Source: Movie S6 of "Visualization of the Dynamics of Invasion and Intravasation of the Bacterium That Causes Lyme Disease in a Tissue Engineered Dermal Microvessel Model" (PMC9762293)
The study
The authors build a perfused vessel of human dermal microvascular endothelial cells in a channel (about 150 µm wide) through a type I collagen gel. They inject Borrelia burgdorferi into the gel to mimic a tick bite, and film how the bacteria move in the gel and interact with the vessel.

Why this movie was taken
It is one of several close-up examples of single bacteria at the boundary between gel and vessel. Endothelial cells are labelled with CellTracker Deep Red (magenta); bacteria (strain B31-A3) express GFP (green). A white arrow is used to mark the bacterium of interest. Single panel, swept field confocal, 20× objective, focused at the vessel's mid-height (equatorial) plane, so the vessel wall appears as a thin magenta band. Imaging was done 24 or 48 h after inoculation (which one is not stated for this movie). One frame per second; the printed clock (mm:ss) runs from 00:00 to 00:41. Scale bar 25 µm. Which side of the band is gel and which is vessel interior is not labelled.

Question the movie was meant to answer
How does an individual bacterium behave when it is at the vessel wall, and where does it go?

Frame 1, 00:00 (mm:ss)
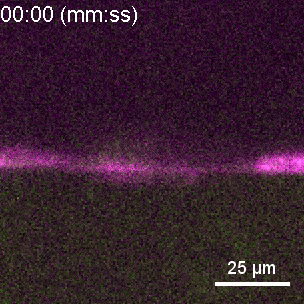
A single layer of human dermal microvascular endothelial cells lines a channel through collagen, forming the barrier a spirochete must cross to get from skin into blood. Here that layer is cut edge-on and appears as a continuous CellTracker-labelled band. It is thick and bright in places, probably where cell bodies and nuclei bulge, and thins to a faint strip between them, where flattened cell margins and perhaps junctions lie; no junction marker is present to confirm this.

Borrelia burgdorferi is known to be long and very thin, and it swims by rotating flagella enclosed in its periplasm, which sends waves along the whole cell body. That lets it push through a fibre mesh and, potentially, through narrow gaps. The experiment asks whether a bacterium reaching this wall crosses it, lingers or turns away.

At the start the wall looks intact, and no GFP-expressing bacterium is clearly resolved in this thin plane. A vague haze over the thickened stretch of wall might be one out of focus. The sides are unlabelled, but one has about twice the GFP-channel background of the other. In companion movies of the same model, bacteria live in and arrive from the side with the higher GFP background, and out-of-focus endothelium bulges on the other. The brighter-background side is therefore probably gel and the darker side lumen.

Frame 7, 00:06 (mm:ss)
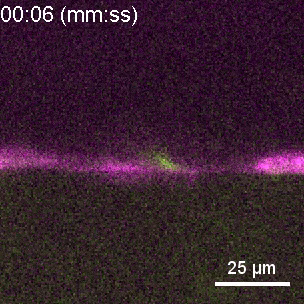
A motile spirochete is now coming toward the focal plane against the endothelium. Through 00:05 its GFP stayed a diffuse haze over the thickened endothelial stretch, condensing slightly in the last two seconds. By 00:06 it has become an oblique streak roughly 10 µm long, with its sharper end at the thinner stretch of wall beside the bulge and a blurred end projecting away on the luminal side. This supports the earlier guess that the haze was an out-of-focus bacterium, although a second cell arriving cannot be excluded.

The GFP signal shifted about 15-17 µm along the wall in one second. Free-swimming Borrelia in one tracking study averaged about 13 µm/s (PMC10703414), so a swimming stroke could account for most of this, helped by the long body swinging or tilting into focus. The blurred part does not show that the bacterium is inside the vessel: endothelium out of the plane projects to the same side, so a body lying against that out-of-plane wall would look alike. Contact with the wall is plausible, adhesion unproven. The endothelial band shows no gap, and no GFP signal is resolved on the gel side, so crossing is not shown.

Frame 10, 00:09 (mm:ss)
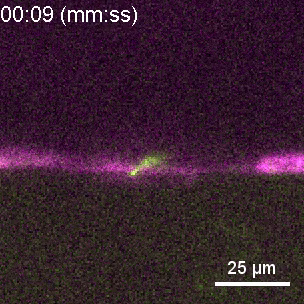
The spirochete stays beside the endothelium while more of its body comes into the focal plane, and one end now overlaps the wall. Its GFP blurs at 00:07 and gathers into a compact spot at 00:08, still blurred and projecting on the luminal side, as a body pointing through the focal plane would. By 00:09 it stretches out, about 12-14 µm long and tilted the opposite way. Its sharp, bright end reaches the gel-side edge of the endothelial band near the bulge, while the other end remains blurred away from the wall. Total GFP roughly doubles between 00:07 and 00:09, so the change is partly arrival in focus as well as turning.

The body's centre moves only about 5-6 µm in three seconds, so flagella-driven flexing and turning explain this better than being carried by flow. The end nearest the wall is now some 15 µm from the earlier meeting point, which argues against one fixed contact. The tip may be probing, adhering to or entering the endothelium, or a trailing end may still be emerging from it. The blurred end could lie against out-of-plane wall instead of in the lumen, and overlap within the optical section could mimic entry, so passage remains unproven.

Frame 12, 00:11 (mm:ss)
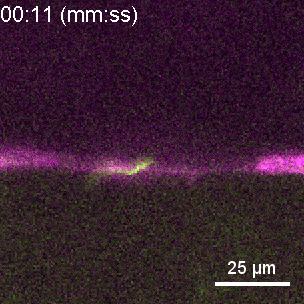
The spirochete now settles into the plane of the endothelium and bends sharply there, as if its flexible body were threaded through or wedged into one spot in the wall. At 00:10 much of its GFP is still a blurred mass projecting on the luminal side, with a faint tail reaching the spot the tip touched at 00:09. By 00:11 nearly all of it lies within the labelled band: a sharp segment about 8-9 µm long runs down to nearly that same spot, then kinks into a fainter stretch of roughly 14 µm along the thickened endothelium, whose end curves a few micrometres toward the gel.

A kink staying within about 1-2 µm while the body on either side changes shape suggests a local hold, perhaps a narrow gap or adhesion. This revives the idea of a fixed contact, though at a different place from the one at 00:06. The new stretch could mean the body is sliding along the wall and toward the gel, or that a part already there has swung into focus. Because the blur cleared as the body drew level with the band, it may have come down along an out-of-plane part of the wall. Neither full passage nor its direction is settled.

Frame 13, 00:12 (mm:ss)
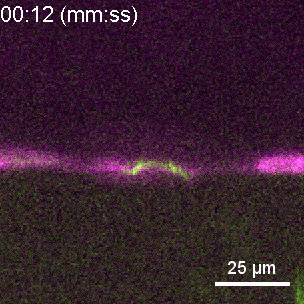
The spirochete slides along the wall past the held spot, arching within the thin stretch of endothelium. The kink stays within about 2 µm of its 00:11 position, but the stretch behind it shrinks from roughly 14 µm to about 4 µm, while the segment beyond it grows from about 8 to 20 µm. One side gains about what the other loses, and about 10 µm in one second is within the range of Borrelia swimming, so the body is probably threading past a fixed point. Some swinging into focus may add to it.

The arch does not stand clear in the lumen. Its crest lies only about 2 µm to the luminal side of the band's centre, still inside the labelled layer, and its leading end bends back to the gel-side edge at a second site, perhaps re-engaging it. Both ends therefore lie toward the gel face, with the middle in or against the endothelium. That fits crawling along, beneath or between endothelial cells better than entry into the vessel, though the bacterium and a thin cell margin cannot be separated here.

A second GFP signal, probably another bacterium, appears in the gel about 40 µm from the wall and over 50 µm from this one.

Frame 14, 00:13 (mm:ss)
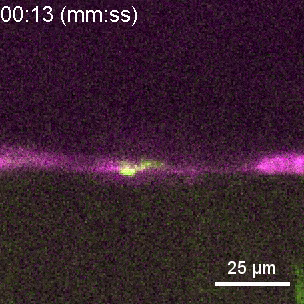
The spirochete has let go of the second site and drawn back toward the held spot, so its motion looks like back-and-forth along the wall rather than steady progress through it. Its extended end retreats about 8 µm, leaving a fainter segment of roughly 10 µm that still lies inside the luminal half of the labelled band. GFP meanwhile concentrates into a bright clump about 5 µm wide at the wall's gel-side edge, within about 2 µm of the former kink.

Total GFP is unchanged from 00:12, so the missing length is probably folded into that clump and not lost from the plane. Periplasmic flagella can reverse, and a reversal against a local hold could produce this; passive recoil of a bent body is another possibility. In living mice, spirochetes leaving vessels also pass through a prolonged phase of reciprocating movement at the endothelium (PMC2542414), so such strokes may be part of crossing in either direction. The persistent spot still favours adhesion or a narrow gap, but no GFP clearly extends into either gel or lumen, so crossing remains unproven.

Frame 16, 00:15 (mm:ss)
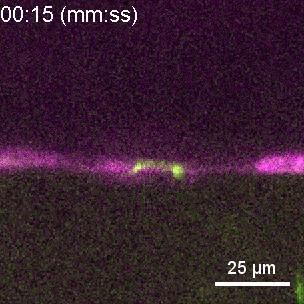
The spirochete now shifts its body along the endothelium from the held spot toward the second site, reversing the retreat seen at 00:13. At 00:14 its extended end advances about 7 µm, back to within a few micrometres of where it reached at 00:12, while the clump at the held spot narrows. By 00:15 the stretch trailing along the wall's gel-side edge there has nearly gone, and GFP gathers instead into a spot about 4 µm wide near the second site, some 17 µm from the earlier clump. A fainter arch links the two within the luminal half of the labelled band, at the same depth as before.

Loss behind, with accumulation ahead, suggests flagella-driven sliding past the held spot, then folding where the leading end meets resistance. Total GFP stays steady, so tilting through the focal plane is probably minor. The second contact was not a single brief touch, since the bacterium has returned there. Repeated shuttling between two sites fits probing or transient adhesion along the interface between endothelium and gel. Neither gel nor lumen beside it holds clear bacterial GFP, so crossing is unproven.

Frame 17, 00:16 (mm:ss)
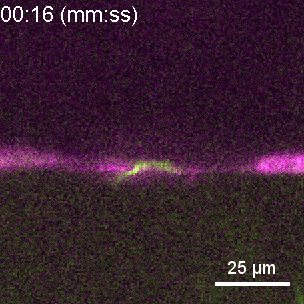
The spirochete reverses again. The GFP folded at the second site disperses within one second, and the body re-extends through the held spot. A tapering tail of about 6 µm reappears past that spot, running obliquely under the thickened endothelium toward the gel. The arch on the other side of the spot stays about 12 µm long, still inside the labelled band, with only a faint end reaching back toward the second site.

Loss at one end and gain at the other again fits back-and-forth sliding past a local hold, probably driven by flagellar reversal, with unfolding contributing. The body now lies as a shallow S, with its steep part at the held spot, the tail at the gel-side edge of the bright endothelial strip and the arch in its luminal half. A bacterium threaded through a narrow gap would look like this, but so would one weaving beneath or between overlapping cell margins. The tail still lies mostly within the faint endothelial haze, and neither exit into gel nor entry into lumen is established.

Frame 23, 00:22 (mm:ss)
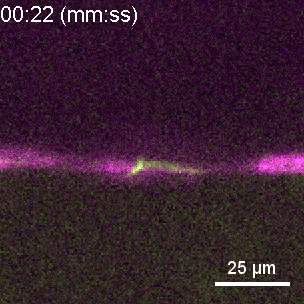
The spirochete now flexes in place more than it shuttles. Its steep bend stays within about 2 µm of one site for six seconds while the two ends move around it, which strengthens the case for a local hold, either an adhesion or a narrow gap. From 00:17 to 00:18 the short end draws in from a tapering tail to a bright stub. At 00:19 the other end dips sharply too, so the body straddles the thin endothelium like a staple, both tips reaching 2-3 µm past its bright strip toward the gel. That second dip flattens by 00:20, so this contact is again brief.

By 00:22 the free arm lies nearly straight along the wall, lengthening in the last second from about 13 to 24 µm beyond the held spot, while the short end loses only about 1 µm. Visible GFP does not rise, so the gain is probably body unfolding along with some sliding through the hold, not new body entering focus. Flagella-driven waves in a tethered body would fit. The arm stays within the labelled layer throughout, so it may lie against the surface or beneath a cell margin; passage remains unproven.

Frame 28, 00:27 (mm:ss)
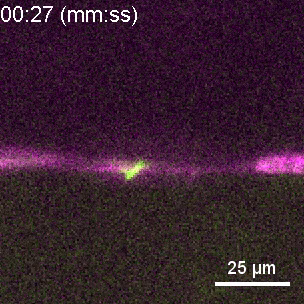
The spirochete draws its free arm back toward the held spot in two strokes, with one re-extension between them. At 00:23 the arm's tip dips past the endothelium's bright strip near the second site, making the staple shape again. The arm then shortens to about 8-9 µm by 00:25, grows to about 14 µm at 00:26 with a bright knot partway along, and by 00:27 is almost gone. What remains is a thick, bright oblique segment about 8 µm long, still crossing the endothelium at the same place.

The end at the wall's gel-side edge is bright when the arm is short and thins when the arm extends, which again fits flagella-driven sliding through a local hold. Total GFP at 00:27 is within about 10% of the preceding frames, so most of the body is probably folded into this short segment and not out of plane. A weak GFP haze also lies over the adjacent thickened endothelium, so some of it may have swung back that way. Every stroke so far has stayed within the labelled layer. After about 16 seconds the hold persists, favouring a bacterium lodged in or adhering to the wall, with no clear exit on either side.

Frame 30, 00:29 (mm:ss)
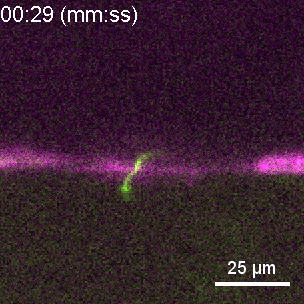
The spirochete now spans the endothelium, with GFP clearly extending beyond both faces of the labelled band for the first time. At 00:28 its lower end stays put while the other arm rears up out of the band into a blurred clump on the luminal side, probably folded or tilted. This is new: in every stroke since 00:12 the arm kept within about 2 µm of the band's centre, and now its end stands about 5 µm from it. By 00:29 the gel-side end has pushed about 4 µm deeper, ending in a bright knob about 7 µm from the band's centre with fainter haze beyond, where the body probably curves out of focus. A thinner, sharp arm of roughly 8-10 µm remains clear of the wall on the luminal side.

The crossing point barely moves as the body straightens through it, which favours threading through a narrow gap over surface adhesion. The spirochete appears to have stopped sliding along the wall and found a way across it, with one end in the lumen and the other in the gel. The 4 µm advance into the gel fits flagella-driven sliding and may be a backward stroke. Transit is not complete, and without a junction marker the route, between or through cells, is unknown.

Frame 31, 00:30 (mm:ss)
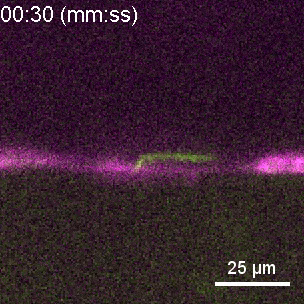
The spirochete now pulls nearly its whole body through the wall onto the luminal face within one second. The bright knob and haze on the gel side are gone, while the luminal arm lengthens from roughly 10 to 25 µm. A short, steep segment still dips into the labelled band within about 2 µm of the held spot. The 00:29 push toward the gel was therefore a brief backward stroke, not a withdrawal.

This is a different pose from the arches at 00:12-00:27. Those lay inside the labelled band, about 2 µm to the luminal side of its centre; the arm now runs straight about 4.5 µm from it, with roughly three quarters of the body's GFP clear of the wall. In a companion movie, a bacterium that had just transmigrated lay 5-6 µm from the band's centre in the same way. Most of this spirochete has therefore probably crossed. Total GFP hardly changes, so the stacked knob and clump must have unfolded as the body slid, probably by flagellar thrust. The visible body, nearly 30 µm, approaches a whole cell, so little may remain beyond the wall. The arm's alignment could reflect flow or surface contact. One end still appears held, so release into the lumen is not shown.

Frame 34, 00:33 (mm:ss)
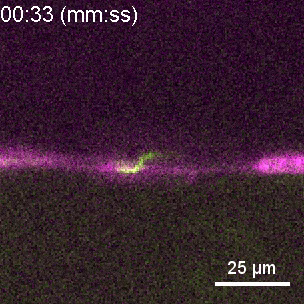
The spirochete holds its extended pose for about two seconds, then abruptly draws back through the held spot. Until 00:32 the arm on the tentative luminal face stays near 25 µm long, with its outer half blurring as if it flexes or tilts. By 00:33 only about 8 µm remains sharp, tapering into a faint tail, while a very bright segment of roughly 6-7 µm has appeared on the other side of the bend, along the lower part of the thickened endothelium.

The bend itself has barely moved, so another flagellar reversal against the same narrow gap or adhesion fits best. If flow helped lay the arm along the wall at 00:30, it did not prevent this retreat. The bright segment and the haze above it suggest folded or overlapping body, which would explain why less length appears than disappears. Unlike at 00:29, this part runs along the wall rather than into the tentative gel, so it may lie beneath, between or inside endothelial cells. Net passage is still not shown.

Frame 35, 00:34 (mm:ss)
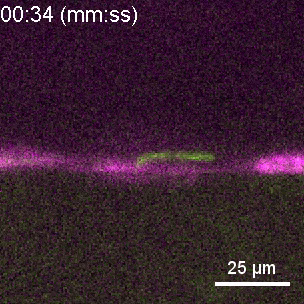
The spirochete reverses again and slides almost entirely onto the tentative luminal face, apparently anchored now by little more than one end. The bright folded segment along the thickened endothelium has disappeared within one second, while the arm lies along the wall for about 26 µm. Its near end curves down to within about 2 µm of the held spot, but only grazes the labelled band instead of dipping steeply into it as at 00:30.

A sharp gain on one face and complete loss of visible GFP on the other fits a flagella-driven stroke through the hold. The speed suggests that the stacked body also unfolded, and the dim stretch midway along the arm is probably a bend leaving focus. The visible length is close to a whole Borrelia, so little may remain in the wall. This resembles late emergence, or a tip adhering to the surface, but similar extensions have been pulled back before, and release is not shown.

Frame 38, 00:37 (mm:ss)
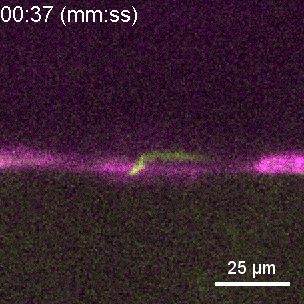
The spirochete keeps working its trailing end back and forth at the held spot, now in shorter strokes, while most of its body stays on the luminal face. At 00:35 the near end dips steeply to about the middle or far edge of the labelled band, at 00:36 it pulls back to graze the luminal-side face, and by 00:37 it re-enters as a bright, oblique segment about 7 µm long. The luminal arm stays straight along the wall at the same distance from it, and its tip fades with each dip; its brighter part falls from about 26 to 18 µm by 00:37, though the faint tip retreats only about 2 µm.

Total GFP and visible length (27-29 µm) stay nearly constant, which favours small slides through a narrow gap, probably with flagellar reversals, plus some tilting of the tip; one-second sampling may miss faster strokes. At least 60% of the GFP stays clear of the wall even at the deepest dip, unlike the retraction at 00:33. The renewed dips therefore look like the tail working in its gap or tether, and remain compatible with late emergence. The deep end stops near the band's far edge, so neither exit into gel nor release into lumen is shown.

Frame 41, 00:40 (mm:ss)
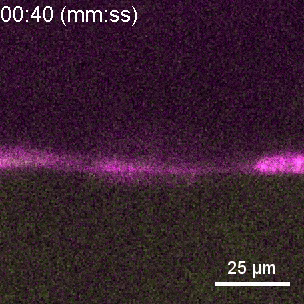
The spirochete abruptly leaves the endothelium, most likely by slipping free of the held spot and being swept into the vessel by flow. At 00:38 it again lies along the luminal face for about 27 µm, with its near end only grazing the labelled band. At 00:39 that end dips back to about mid-band while the arm stays extended, so it still seems anchored. By 00:40 all its GFP is gone, with no stub, clump or haze at the wall.

Earlier strokes always left part of the body at the hold, so total loss within one second looks like detachment. Flow could clear the field between frames, which swimming probably could not. Companion movies of crossing bacteria end the same way: the body spans the wall or lies tethered on its luminal side, then vanishes completely. Here almost the whole body was already on the luminal side, so release would complete intravasation. The exit itself falls between frames, however, and rapid movement out of the focal plane remains possible. The endothelium shows no resolvable gap afterward, so any opening was probably narrow or quickly closed.

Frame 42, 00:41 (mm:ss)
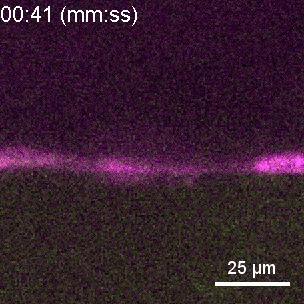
The endothelium shows no visible change, and the spirochete has not returned: no GFP stub, clump or haze is resolved at the held spot or along either face of the wall. A second empty frame makes a brief flick out of focus less likely and fits detachment followed by removal in flow, although a bacterium outside this thin plane would look the same.

The labelled layer remains continuous where the body was threaded. Any passage was therefore probably too narrow to resolve here, or closed quickly, and left no gross damage; barrier function was not measured.

The movie best supports intravasation in steps: sliding back and forth within the wall from 00:11 to 00:27, spanning it at 00:29, lying almost entirely on the luminal face from 00:30 with one end still held, then abrupt loss between 00:39 and 00:40. Its first arrival from the gel was out of focus and not seen, and the final release fell between frames, so the start and end of the crossing are inferred.

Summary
Human dermal microvascular endothelial cells form a thin barrier between collagen gel and vessel interior. Borrelia burgdorferi is known to swim by rotating periplasmic flagella, which bend its whole body and can push it through narrow spaces. From 00:00 to 00:05 only diffuse GFP haze lay over the wall, and from 00:06 one spirochete came into focus beside it. By 00:11 its body lay within the labelled endothelial band, bent at one spot beside a thickened stretch, and this spot barely moved until 00:39. From 00:12 to 00:27 the bacterium slid and flexed back and forth there, its arch never more than about 2 µm to the luminal side of the band's centre and its ends dipping toward the gel. At 00:28-00:29 it spanned the wall, with one end in the probable lumen and the other in the gel. At 00:30 nearly its whole body lay straight along the luminal face, about 4.5 µm from the band's centre, with one end still held. It drew back once at 00:33, re-extended at 00:34, and made short dips until 00:39. It was gone by 00:40 and absent at 00:41. The endothelial layer stayed continuous throughout.

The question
The movie answers this largely. At the wall the spirochete neither passes straight through nor turns away. It works back and forth along the endothelium for about 16 seconds (00:11-00:27), then threads across at the held spot (00:28-00:30) and stays mostly on the luminal face for about nine seconds, tethered by one end. Total loss between 00:39 and 00:40 best fits release into the lumen and removal by flow, completing intravasation. The sides are unlabelled, but companion movies support the assignment. Arrival from the gel was out of focus, the exit fell between frames, and movement out of the focal plane could look the same.

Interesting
First, the spirochete reversed every one to a few seconds before crossing. In mouse vessels, spirochetes travelling the other way, out of the blood, show end-first penetration, prolonged reciprocating movement and a rapid exit (PMC2542414), so similar strokes may serve crossing in both directions. I am confident of the back-and-forth motion, less so that flagellar reversal causes it. Faster volumetric imaging of wild-type bacteria and of cheA2 mutants, which cannot reverse (PMC10703414), would test this.

Second, after most of the body had crossed, the bacterium remained held for about nine seconds, perhaps by a trailing tip. A companion movie shows a longer tether of this kind before release. Release may be a separate, slow step limited by adhesion or by escape from the gap. This is a moderate-confidence guess. Adhesin mutants, and release times with and without flow, could distinguish these.

Third, the hold sat at the edge of a thickened endothelial stretch, and no gap was resolved afterward. The spirochete may use a cell margin that stays tight or reseals quickly, or pass through a cell: work in cultured microvascular monolayers supports a transcellular route (PMC11792520), whereas mouse imaging found escape mainly at junctions (PMC2542414). Confidence is low without a junction marker. VE-cadherin labelling, with a fluorescent dextran leak assay during transit, would test this.

